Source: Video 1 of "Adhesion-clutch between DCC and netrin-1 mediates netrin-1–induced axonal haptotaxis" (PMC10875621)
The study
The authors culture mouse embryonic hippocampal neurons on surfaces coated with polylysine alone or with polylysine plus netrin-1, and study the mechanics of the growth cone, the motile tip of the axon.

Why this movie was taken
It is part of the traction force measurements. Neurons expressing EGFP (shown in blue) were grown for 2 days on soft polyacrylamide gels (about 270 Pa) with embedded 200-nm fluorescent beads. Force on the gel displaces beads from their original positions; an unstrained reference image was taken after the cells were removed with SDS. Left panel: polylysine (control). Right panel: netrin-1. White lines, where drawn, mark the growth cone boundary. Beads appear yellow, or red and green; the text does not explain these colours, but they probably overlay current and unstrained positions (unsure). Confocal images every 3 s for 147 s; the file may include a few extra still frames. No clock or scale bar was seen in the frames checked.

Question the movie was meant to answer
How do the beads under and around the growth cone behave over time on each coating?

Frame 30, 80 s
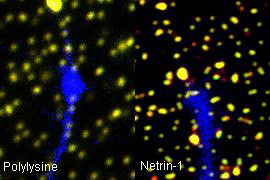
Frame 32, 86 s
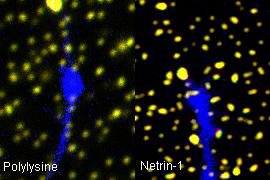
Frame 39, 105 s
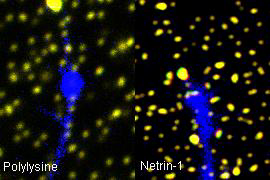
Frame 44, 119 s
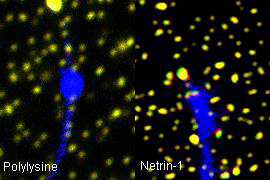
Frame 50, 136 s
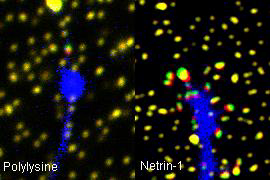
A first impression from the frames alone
The polylysine cone's leading process thins and its central domain rounds up well before the first clear bead pull. Seen: EGFP at the base of the leading process fades from the mid-70s, the central domain shortens and is nearly round by 108 to 111 s, and one bead under the leading process begins moving toward it only at about 114 to 119 s. If traction drove cytoplasm, strain should come first or together. Inference: the process may be draining or withdrawing while still stuck at one point, so the late pull would reflect tension in a retracting process and not productive clutch coupling.

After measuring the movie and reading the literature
Weak pull, release, rounding, then stronger pull
In the one growth cone filmed on polylysine, the front dims and the centre rounds up before the strongest pull on the gel, but the same spot had probably been pulled weakly and let go about 40 seconds earlier.

The mechanism cannot be tested here: there is one polylysine cone, one clearly pulled bead of 46, no membrane or actin label and no z-stack.

The shape change the reader saw is real. The central domain goes from elongated (aspect ratio 2.13) to nearly round (1.28), and EGFP at the base of the leading process falls from 85 to 24 units. It is not simple bleaching, because distal process, shaft and body stay steady until about 96 s, and bead focus does not change. Frames 1-4 are duplicate stills, so time runs from frame 5.

The claim that strain comes only afterwards probably fails. The bead under the process was displaced toward the cone by 0.38 pixel, about 25 nm, from 33 to 66 s, and was back at baseline at 69 s. Luminance agrees, a simulated static bead does not reproduce the step, and an injected shift does. None of 45 other beads rises and falls this way, and the authors' kymograph shows the same sag. Against it, two other beads near EGFP show steps almost as large, one sideways at the same moment, so I give the early pull about 85%.

The corrected order is weak pull, release, most of the rounding, then a larger pull from about 102 s reaching 1.5 to 1.9 pixels, about 0.1 um. About 10% of the shape change precedes the release, and fitted ramps start near 50 s, so the release need not be what set off the rounding. The second pull starts as the distal process loses EGFP.

My reading is intermittent grip and slip in a cone whose front partly withdraws while held at one contact. The authors' outlines, whose tip recedes by about 1.3 um, support withdrawal. That the late pull is process tension rather than renewed coupling is inference, since both move the bead rearward. Lifting out of focus is not excluded.

In the netrin-1 panel, 11 of 72 beads load, release and reload with no rounding, and 0 of 3 netrin-1 cones rounds before a pull. Rounding before the large pull is therefore 1 of 1 on polylysine, with no second gel movie to check.

The paper plots the bead's history and the rounded end state without discussing either. Fluctuating traction (PMC4624864) and collapse with attached fibres (PMC3705140) are known. What remains is one instance of the two in sequence.

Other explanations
1) Clutch re-engagement alone, shape change incidental (about 25%). For: 11 of 72 netrin-1 beads load, release and reload without rounding; the paper reports DCC on polylysine mostly slipping with brief grips (Fig 6). Against: second pull coincides with distal EGFP loss.
2) Front lifts out of the confocal plane or the cone thickens, so EGFP dims without withdrawal (about 15%). For: single-plane cytosolic EGFP; outline far larger than visible EGFP. Against: bead plane in focus; Fig 1D outline recedes. Not excluded.
3) Bleaching or display scaling (<3%). Against: base falls while distal process, shaft and body stay flat to about 96 s.
4) Reader's order correct because the early pull is an artefact of compression or EGFP crosstalk (about 15%, a question separate from the mechanisms above). For: similar-sized steps in two other EGFP-adjacent beads, one also at 69 s. Against: luma, far beads, unique rise-and-fall direction, published kymograph.

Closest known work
Nearest: PMC4624864 (opened in passages): traction in growing DRG axons, images every 2 s; local stress peaks rise and fall stochastically and tension fluctuates; many neurites retracted under near-continuous illumination. Same: transient local pulls, and a possible light-induced withdrawal here. Differs: only advancing cones analysed. Left as new: one polylysine cone in which rounding lies between a weak and a strong pull at one spot.
PMC3705140 (opened in passages): NG108-15 collapse into a bulb; attached filopodia drawn out as retraction fibres under contractile pull. Same: bulb plus attached process. Differs: cell line, no traction measurement in the passages read.
PMC4493769 (opened in passages): review of clutch slippage and myosin II retraction. Same: mechanism. Differs: no such sequence.
PMC6080949 (not opened): shootin1 and netrin-1 coupling.
Chan and Odde 2008 load-and-fail: known from the citation and established knowledge, not opened.

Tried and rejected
Single-hinge onset fits gave unreliably early onsets for gradual traces; ramp fits and window means were used, and the ramps still start near 50 s. Near beads (62,62) and (99,71) show late apparent shifts of -0.3 to -0.4 px away from the cone, opposite to traction; not interpreted, because weak beads and 16-px chroma blocks are not separable from gel effects. A scan over all times and directions showed the early step is the largest of 46 but not isolated, so my first <5% for an artefact was raised to 15%. Video 4 bead tracking was too noisy for slip timing. The first null test failed with a code error and was rerun.

